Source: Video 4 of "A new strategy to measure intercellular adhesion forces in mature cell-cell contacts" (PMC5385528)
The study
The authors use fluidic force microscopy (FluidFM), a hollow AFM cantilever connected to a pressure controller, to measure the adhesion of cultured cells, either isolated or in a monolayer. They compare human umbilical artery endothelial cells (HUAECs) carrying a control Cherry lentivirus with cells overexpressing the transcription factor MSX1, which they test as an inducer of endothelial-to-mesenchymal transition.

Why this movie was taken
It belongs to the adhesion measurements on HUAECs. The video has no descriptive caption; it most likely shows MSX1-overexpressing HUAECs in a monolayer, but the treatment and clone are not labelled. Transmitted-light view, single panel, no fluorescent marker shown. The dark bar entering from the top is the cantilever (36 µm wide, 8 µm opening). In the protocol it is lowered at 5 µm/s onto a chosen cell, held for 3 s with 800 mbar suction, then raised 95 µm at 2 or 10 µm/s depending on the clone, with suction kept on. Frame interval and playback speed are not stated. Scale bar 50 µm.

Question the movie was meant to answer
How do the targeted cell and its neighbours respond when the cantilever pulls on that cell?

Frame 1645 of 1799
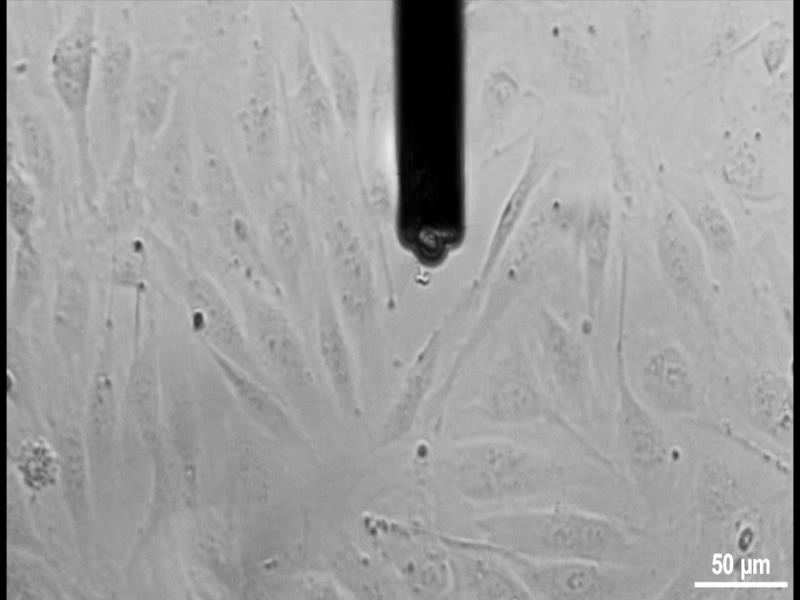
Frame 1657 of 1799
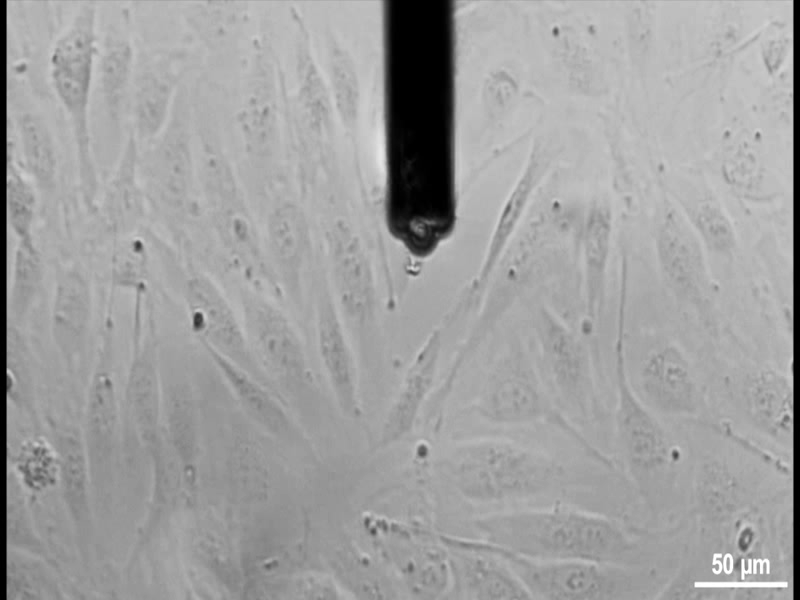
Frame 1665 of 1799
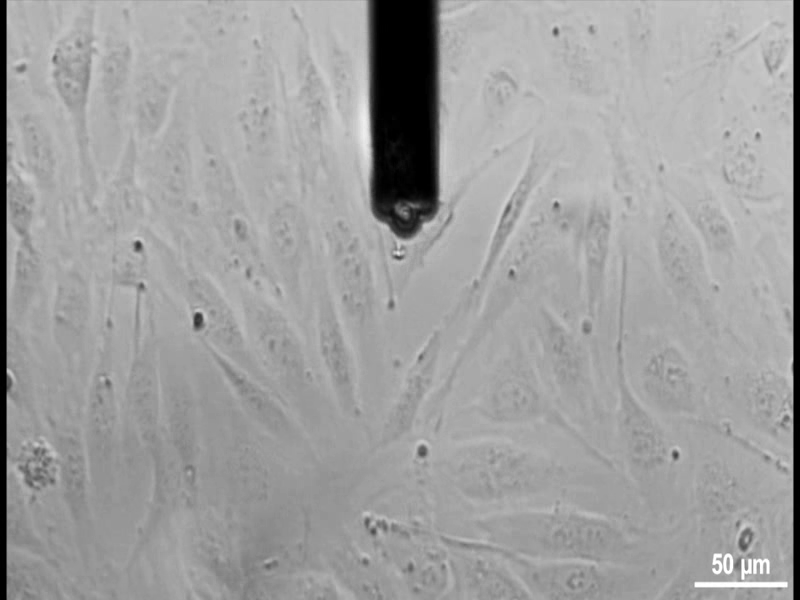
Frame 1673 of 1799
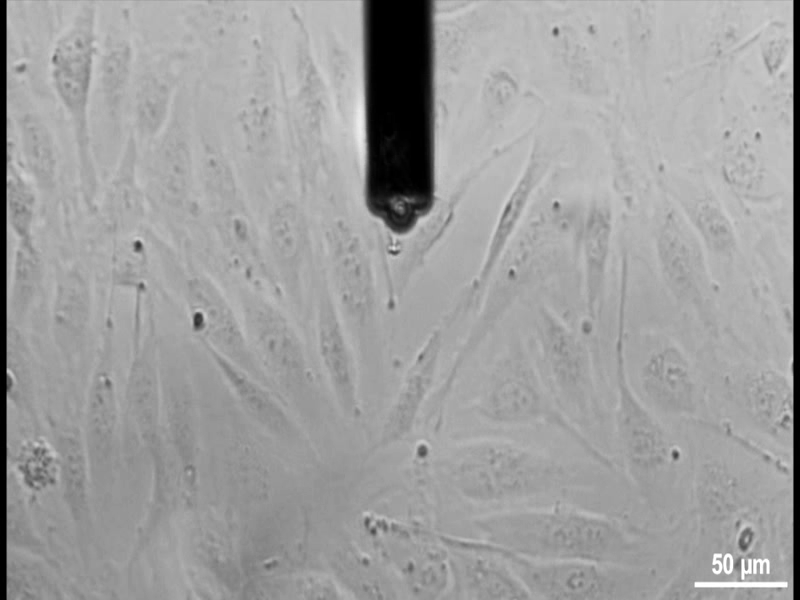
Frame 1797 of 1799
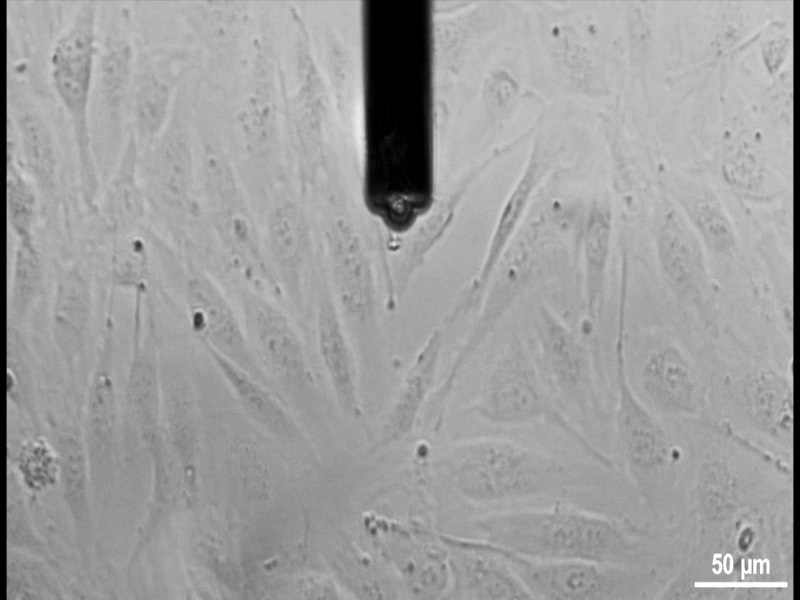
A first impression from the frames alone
The ragged sheet may be a torn part of the target, so removal may not have been whole-cell. Seen: the uncovered sheet has an irregular border with small points, a short dark streak parallel to its edge, and granules. Its position partly overlaps the granular region over which the probe was aligned before the pull. The notes assign it to a resident neighbour, but the soft pre-pull border makes target and neighbour hard to separate. Inference: either a neighbour's edge was frayed when overlap or junctions broke, or part of the target tore and stayed on the matrix. These differ for interpretation: tearing would make the measured force partly a membrane and cortex strength rather than adhesion.

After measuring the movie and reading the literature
The "torn" sheet is mostly the neighbour, still there
In this one pull, the body of the granular sheet seen beside the hole was already in place beforehand, about 20 µm from the grabbed part of the target, so it is very probably a neighbouring cell and not a torn piece, although its outermost few micrometres changed too much to be traced.

One cell in an MSX1-overexpressing endothelial layer is sucked onto a hollow cantilever and lifted off. When the probe backs away, a granular sheet with a dark-edged border appears beside the bare ground. The first reader asked whether it is a piece torn from the target, which would make the measured force partly a tearing force.

Two tests did not come out cleanly. The outermost 3 µm of the sheet cannot be matched to the earlier image (0.44 against 0.45 for the best wrong position). The neighbour's nucleus is hidden by the bar and glare. Membrane labels would need new experiments.

The sheet's body can be tested. Before the pull, two granular regions lie side by side, separated by bright border lines, about 20 µm apart. The aperture came down on the right-hand one. Afterwards that one has lost its pattern (0.34, wrong positions up to 0.41). The left-hand one, the sheet, is recovered within half a micrometre (0.92 against 0.67); undisturbed cells give 0.94-0.95. The probe parks where it started, so the same part is seen both times. The emptied ground is nearly featureless, its texture falling from 5.3 to 0.6. The body of the sheet is therefore very probably a resident neighbour.

The edge did change. It lies about 0.9 µm further in, the process above it about 2 µm. A dark line formed along it, a change of -35 grey levels that none of 602 control boxes reached. The right neighbour darkened as well; the lower cell stayed within the control range. Release and thickening of a freed margin is my inference. A thin strip of target membrane at the rim is not excluded. The border is not measurably rougher than before.

A particle doublet about 59 µm from the aperture was drawn to the tip. If it sat on the target, the tail came away too.

Over three endothelial movies the target's pattern is lost in 3 of 3, and 9 of 10 neighbours still register. The exception, in SV1, was displaced beyond matching. Edges darkened in 7 of 9 places and lightened in two. One movie per condition allows no comparison of treatments.

The paper asserts complete detachment and draws it; I found no remnant check in it. A later protocol uses probe movement and fluorescence for that purpose. The wider caution about membrane too thin to see remains, but this sheet is not evidence for tearing. The result is ordinary.

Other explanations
(1) The whole sheet is a torn part of the target: about 3%. For: one transmitted-light channel, no label, nucleus unseen. Against: granules in place, border lines already there, about 20 µm from the target body. A torn piece that stayed exactly in place, being an undisturbed lobe of the target, is the form that registration alone cannot exclude; the border lines and separate granular body argue against it.
(2) A rim of up to about 3 µm is target membrane left on the neighbour's edge, or neighbour membrane torn off: about 9%. For: the streak is new, lies near the old contact line, and the rim is untraceable. Against: the right neighbour shows the same change, and the border lies inward of its old place.
(3) Remnants too thin for transmitted light on the bare ground: cannot be tested here, and independent of the sheet.
(4) Focus or drift artefact: rejected for the granules (undisturbed cells 0.94-0.95 in the same frames). For the streak, 0 of 602 control boxes reach its change, though optics at a free edge may add contrast.

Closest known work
Nearest: PMC5385528 (opened, source): same movie and same whole-cell reading, asserted without before/after registration. Next: PMC12996985 (opened): FluidFM on labelled fibroblasts overlaid on an unlabelled monolayer; same concern, with probe movement to check completeness and fluorescence to confirm removal; differs in that the target lies on the layer, not in it. PMC6952389 (opened by word search only, a check, no match for remnant or rupture terms) and PMC6857480 (opened by word search, a check, peel-off versus lift-off under shear) do not address neighbours. PMC9095720 and PMC10103301: abstracts only. What is left as new: only the registration check on this one movie; no new biology.

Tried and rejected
Rim registration: failed, 0.44 vs null 0.45. Small 19-px templates: best of 361 shifts reaches 0.5-0.74 even in the emptied target, so not evidence; replaced by outlined templates. Right spindle cell: small template 0.69 at (-5, 9) px; outlined template 0.82 at (1, 1), null 0.71, a weaker match than elsewhere because its edge changed. Added border roughness: none. Slow relaxation of the sheet: none, frames 1669-1798. Composite for the neighbour's nucleus: blocked. Lower cell's edge: first box held the doublet (-89 to -49); doublet-free box -6 to -15, within the control range. Edges that got lighter, against the pattern: SV1 right (-85 to -69), SV3 left (-17 to -6). SV3 footprint texture contaminated by material at the tip (SD 4.0).

